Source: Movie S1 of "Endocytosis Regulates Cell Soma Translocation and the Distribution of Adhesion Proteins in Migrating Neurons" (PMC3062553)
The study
The authors culture explants of newborn neurons from the anterior subventricular zone (SVZa) of rodent brain in a three-dimensional Matrigel and collagen gel, film neurons that leave the explants, and test what clathrin and dynamin, two parts of the endocytosis machinery, do in migration.

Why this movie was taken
It compares two kinds of transfected neuron in the same culture. Red cells express wild-type dynamin (WT-dyn) with tdTomato; green cells express K44A-dyn, a dominant negative dynamin with disrupted GTPase activity, often used to block endocytosis, with GFP. Both colours are cytoplasmic markers that show cell shape; they do not report dynamin itself. In the opening frame a red arrow marks a WT-dyn cell and a green arrow a K44A-dyn cell. Single panel, widefield fluorescence, one image per minute, 65 frames; no clock or scale bar is visible in the frames supplied. Neurons typically have a cell body and a leading process.

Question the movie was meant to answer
How do the cell body and leading process of each marked neuron behave over time, and do the two neurons differ?

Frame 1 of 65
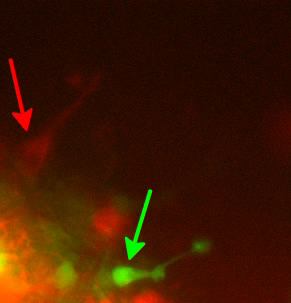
These are newborn neurons from the anterior subventricular zone, leaving an explant through a Matrigel-collagen gel. From other work, such neurons migrate in two steps: the leading process extends and explores, a swelling carrying the centrosome and Golgi often forms in it ahead of the soma, and then the nucleus and cell body jump forward, driven by microtubule pulling and actomyosin contraction. The cell must also let go of its adhesions, and endocytosis could help by taking adhesion receptors such as integrins back inside. Dynamin uses GTP to pinch clathrin-coated pits off the membrane; K44A-dyn interferes with this, so the comparison asks which step of migration needs it.

Both marked neurons are already polarised, with processes pointing away from the dense explant. The WT-dyn neuron, faintly filled with tdTomato, has a tapered soma at the explant margin that runs smoothly into a long leading process, apparently forked near its tip. The K44A-dyn neuron has a rounded soma, a thick proximal process with a swelling, and a thin distal segment ending in an enlarged tip, probably a growth cone. That swelling resembles the pre-translocation dilation, but GFP shows only shape, so its contents are unknown. K44A-dyn has therefore not prevented polarity or process formation here; movement cannot yet be judged.

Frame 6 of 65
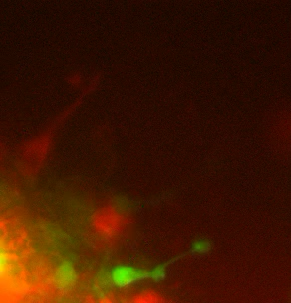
The system's behaviour cannot be read from this stretch, because it holds one moment rather than five minutes of it: the six frames repeat the same image, with the arrows removed in the last. Neither neuron has therefore been shown to pause, and nothing here bears on whether K44A-dyn slows the soma. Live growth cones remodel within minutes, so even a resting pair would have shown some change at the tips.

The image still defines the starting state. The WT-dyn soma lies at the explant margin with a tapering leading process, and the K44A-dyn neuron has its rounded soma, a proximal swelling and an enlarged tip. The patch beside the WT-dyn tip is separated from the process by a dark gap here, so it could be an out-of-focus branch or part of another cell. Elapsed time in the recording starts from this image.

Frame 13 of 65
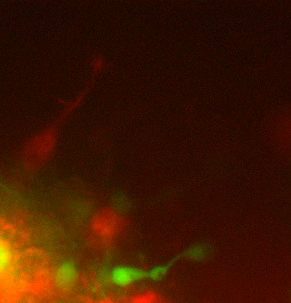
The WT-dyn neuron is now exploring and extending its leading process, with its soma beginning to follow. Its tip splits into connected branches, resolves to one, forks again and resolves again, while advancing into the gel by about half a soma diameter and ending in a small enlargement; a short side branch later appears midway along the shaft. This is probably actin-driven probing, with microtubules stabilising the chosen branch. The branch joined to the shaft makes it likely that the patch beside the tip at the start belonged to this cell. The soma edges forward much less than the tip and its rear becomes more compact, which could be early adhesion release and rear contraction, though no full somal jump is seen.

The K44A-dyn neuron also remodels its process, but without net advance: its tip becomes broader and fainter, partly perhaps from defocus, and the distal shaft thickens and bends. Its soma stays put, while the persistent swelling develops a dim centre, possibly an organelle or vacuole excluding GFP. Tip dynamics therefore survive K44A-dyn here, but the somal difference is still too small to separate a block from a pause.

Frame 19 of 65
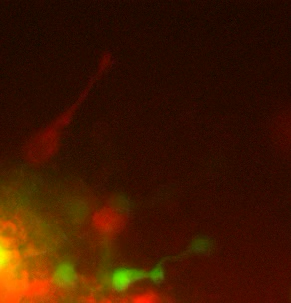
The WT-dyn neuron prunes its side branches, and a swelling appears in its proximal leading process, just ahead of the soma. Branches emerge on one side of the shaft and then the other, last near the soma, and are gone within about five minutes, leaving one straighter process whose tip advances slightly. The swelling could be the dilation that precedes nuclear translocation, but it sits near the last branch and may partly be cytoplasm from its retraction. The soma creeps forward and its rear rounds up, consistent with gradual release rather than a jump.

The K44A-dyn neuron still remodels distally: its tip compacts, then broadens again and shifts slightly outward, while the thin shaft bends sharply where it leaves the swelling. Neither soma nor swelling advances. This cell had its swelling from the start, so forming one has not been enough to bring the soma forward; defective adhesion release or weak pulling could explain that, but a long pause still could too. The swelling's dim centre is now less distinct, weakening the idea of a stable vacuole.

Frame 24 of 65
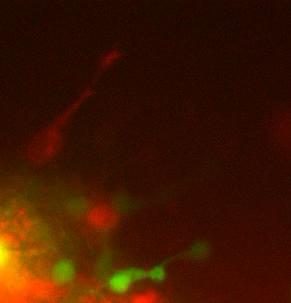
The WT-dyn neuron keeps exploring with its leading process while its cell body nearly stalls. The tip first spreads, then compacts into a narrow point angled slightly away from the shaft, and gains a small net advance with fine projections. This fits a growth cone sampling the gel and committing to one direction. A new short spur appears midway along the shaft in the latest frame. The swelling seen earlier has smoothed into a longer taper without a somal jump, which weakens the idea that it was a mature pre-translocation dilation; forward-moving cytoplasm could explain both shapes.

The K44A-dyn neuron makes no headway. Its swelling stays fixed while its soma is displaced by less than a fifth of its diameter, mostly sideways, so the process between them bows. A weakly GFP-filled neighbour touching the soma broadens on the opposite side over the same minutes, so crowding by that cell could have pushed it; a loss of tension in the process is the other possibility. The distal shaft loses its sharp bend, and the faint tip draws back a little. Neither soma has made a clear jump over this interval, so this stretch alone does not separate blocked translocation from a pause.

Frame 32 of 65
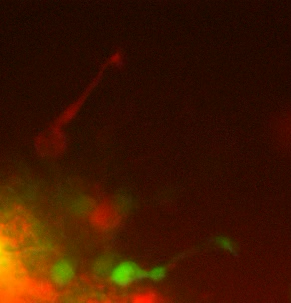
The WT-dyn neuron now looks set up for somal translocation. Within a few minutes its soma changes from a teardrop to a compact, rounded body, while a spindle-shaped swelling forms in the proximal leading process, separated from the soma by a narrow neck. The soma's tdTomato signal falls by roughly a quarter as the proximal process's rises by more than half, so cytoplasm is probably moving forward already, though a change of focus could add to this. This is a better candidate for the pre-translocation dilation than the earlier swelling, though tdTomato cannot show whether the centrosome or Golgi has entered it. The rear edge moves forward more than the front, suggesting rear release or contraction. Meanwhile the tip forks, loses one branch and gains no ground, so activity has shifted from extension toward the soma.

The K44A-dyn neuron does the reverse: its growth cone advances by about one soma diameter, then compacts and sharpens, partly by coming into focus. The distal shaft thins as it lengthens. Leading-process extension therefore survives K44A-dyn here. Its soma rounds up and swings back, mostly sideways, to where it lay before, straightening the bowed link, just as the weakly GFP-filled neighbour gathers into a compact body beside it. The swing is probably relief from crowding or restored tension, not a step toward the swelling, which the soma does not enter.

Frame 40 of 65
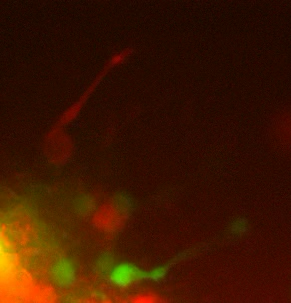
The WT-dyn neuron has still not translocated its soma, but it is realigning it. The rounded cell body swings mostly sideways about its neck, while the swelling ahead of it persists almost in place and the neck broadens into a more continuous taper. Tension through the process, with loosened attachments at the rear, could cause this pivot; neighbouring cells shift much less, so drift does not explain it. The tip compacts, forks again, then sends out one narrow forward projection, so probing resumes before any nuclear jump. The swelling remains only a candidate dilation.

The K44A-dyn neuron separates its two ends further. Its growth cone advances and turns slightly, becoming rounder and fainter, probably partly by leaving focus, while the soma stays put. The swelling now tapers into a broader distal shaft, perhaps as cytoplasm moves forward. Continued extension without somal advance fits impaired translocation, but the WT-dyn soma has gained little forward ground here too.

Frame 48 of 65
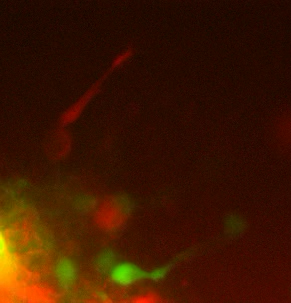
The WT-dyn neuron is shifting cytoplasm from its soma into the proximal leading process, probably in preparation for nuclear movement. The swelling enlarges and brightens along the shaft, while the soma shrinks slightly, dims and shows a faint rim around a darker centre. That centre is probably the nucleus, partly excluding tdTomato, though defocus could contribute. A sharp neck now separates soma from swelling, strengthening the case for a pre-translocation dilation; microtubule pulling or actomyosin squeezing could drive the transfer. The rear edge draws forward a little, but the nucleus has not passed the neck. The tip remodels without net gain, and a small spur appears midway along the shaft.

The K44A-dyn neuron has stopped extending: its growth cone broadens and fades, partly refocuses, and ends slightly withdrawn. The soma tapers more into its link to the swelling, perhaps under tension, but barely advances, and the swelling stays fixed. The contrast so far is in proximal reorganisation, not completed translocation.

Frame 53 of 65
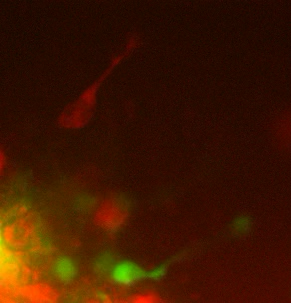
The WT-dyn neuron completes a somal translocation. Over about three minutes its old cell body shrinks behind the neck while the swelling ahead enlarges, until only a small remnant trails. In the last minute this joins the rest as one teardrop-shaped soma where the swelling had been. The neck stays nearly fixed as the soma empties through it, so the nucleus probably squeezed through, driven by rear actomyosin contraction, microtubule pulling or both; a mottled, dimmer centre may mark it, though tdTomato does not label nuclei. No tail remains visible, so rear adhesions must have been released, a step where endocytosis could help. The result supports the swelling as a pre-translocation dilation. The tip also advances and broadens faintly, so leading-edge activity continues during the jump.

The K44A-dyn neuron's growth cone compacts and gains a little ground, but its soma and swelling stay separate and nearly fixed. The two cells now differ clearly in somal translocation, although one cell of each type cannot exclude a long pause.

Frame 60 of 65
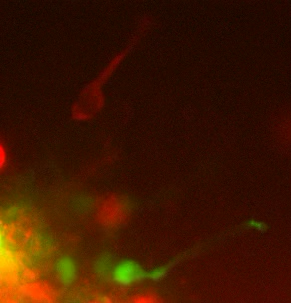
The WT-dyn neuron keeps moving after its somal jump, first at the tip and then at the soma. Its faint tip gains about two thirds of a soma diameter, nearly all before the soma's rear edge starts moving again in the last three or four minutes; the rear gains somewhat less, so the leading process is not used up. The front of the soma first bulges while its rear narrows around a dim centre; the soma then becomes an oval and rounds up farther from the explant. The clearer dim oval, probably the nucleus excluding some tdTomato, supports the idea that it came through with the soma. Cytoplasm now forms a bright cap behind it, where rear actomyosin contraction could push, although tdTomato cannot show myosin. The proximal shaft thickens as the soma follows.

The K44A-dyn neuron's growth cone broadens outward, darts forward as a small, spiky structure, partly by coming into focus, and then draws back, keeping a gain of about half a soma diameter. Its soma and swelling remain in place. Probing without somal advance fits impaired translocation rather than lost leading-edge activity, and a fixed soma beside an advancing WT-dyn cell rules out field drift.

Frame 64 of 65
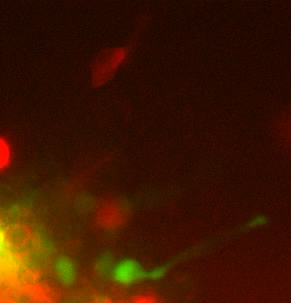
The WT-dyn neuron completes a second somal translocation, after a much shorter preparation than the first. Its soma rounds up as the cap behind the dim centre spreads and fades, while the proximal process thickens and brightens into a swelling. The soma then stretches through the joining region, leaving a small rear bulge, and within the next minute gathers into a compact, angular body where the swelling had been. The passage itself is about as quick as before, two to three minutes, but the swelling formed only about three minutes ahead of it, whereas the first one stood for more than twenty. The motile state was probably already switched on. Repeating this sequence strengthens the case for the swelling as a pre-translocation dilation; pulling from ahead and rear contraction could both act. No tail remains, so the rear is no longer visibly held. The tip does not advance, so this time the soma catches up and the leading process shortens.

The K44A-dyn neuron's growth cone hooks, then compacts and reorients without clear gain, while its soma and swelling stay fixed. Over the movie it extends its process but never translocates its soma. This fits dynamin, perhaps through adhesion-receptor endocytosis, being needed for somal movement, but these two cells show neither endocytosis nor adhesion directly.

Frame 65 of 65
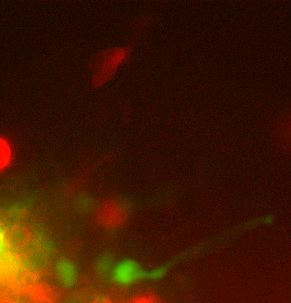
The WT-dyn neuron pauses after its second somal translocation. Its cell body stays where it landed and keeps its angular shape, with tdTomato brightest toward the base of the leading process and dimmer at the rear. The dim part may hold the nucleus, or simply be thinner or out of focus. The faint tip broadens slightly without clear advance, and no new swelling has separated ahead of the soma, so another jump does not look imminent. One minute of rest fits saltatory migration.

The K44A-dyn neuron's growth cone contracts from an elongated shape into a small knob and gains a little ground, while its soma and swelling stay put. Its leading process is therefore still dynamic at the end, weakening general ill health as the explanation for its immobile soma. The final contrast remains extension without translocation, but a single pair of cells cannot show how dynamin acts.

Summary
Newborn SVZa neurons migrate by coupling two movements: the leading process probes and extends, then the soma is brought forward into it. The first six frames are one held image, so the movie covers about 59 minutes, counted here from that image. In the WT-dyn neuron, the first 18 minutes were mainly tip advance, branching and pruning. From about 20 min its soma rounded, a swelling formed ahead of it, and cytoplasm shifted gradually from soma to swelling. The soma passed through the neck at about 44–47 min and jumped again at about 55–58 min, after only about three minutes of renewed swelling, leaving no visible tail. It ended about three and a half soma diameters from its start. Microtubule pulling, actomyosin contraction and adhesion release probably drove this, but none was labelled.

The K44A-dyn neuron kept a dynamic growth cone and lengthened its leading process by about three quarters, doubling the part beyond the swelling. Its soma ended within a fifth of a diameter of its start, after one small sideways swing and return beside a crowding neighbour. Endocytosis may help the soma release or recycle adhesions.

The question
The movie partly answers the question. For the marked pair the contrast is clear: the WT-dyn cell advances both leading process and soma, whereas the K44A-dyn cell extends its leading process without translocating its soma. Frames 1, 40, 53 and 65 show this best. Until frame 40 the difference was weak, because the WT-dyn soma had mostly rounded and pivoted; frames 50–53 and 61–64 show its jumps. Continued growth-cone activity argues against general ill health in the K44A-dyn cell, but not against a pause: neuroblasts in stationary phases also keep a motile leading process over an immobile soma (PMC7838331). With one cell of each type, no endocytosis, adhesion or nuclear marker identifies the blocked step.

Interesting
1. Both tips gained similar ground, but only the WT-dyn soma followed, so extension may be less sensitive to K44A-dyn than somal movement. In two companion movies of the same study, neurons given the dynamin inhibitor MiTMAB stop moving their somata while their processes persist, one still extending, and the somata advance again after washout. That favours a reversible, dynamin-linked stall, though drug specificity is untested here. I am fairly confident of the pattern, not of the mechanism. Tracking nuclei in many K44A-dyn cells would test it.

2. The K44A-dyn neuron had a swelling throughout, yet its soma never entered it, so dilation and nuclear entry may be separable. Olfactory interneurons lacking the mechanosensitive channel Tmem63b also grow longer processes in Matrigel without efficient somal translocation, because tension fails to activate rear myosin (PMC11790904). K44A-dyn could break that coupling instead of adhesion release; this is a guess. Myosin, clathrin and integrin reporters with nuclear and centrosome labels would distinguish these.

3. Unmarked cells show that genotype alone does not set movement. A tdTomato-positive cell body near the K44A-dyn neuron moved only about a third of a diameter, and a weakly GFP-filled neighbour appeared to gather forward into a compact body at about 15–20 min, either a small somal shift or a change of focus. The tdTomato cell's stillness is clear; the GFP cell's movement is uncertain. Longer recordings of many cells, scoring pauses and viability, would show how unusual the K44A-dyn stall is.

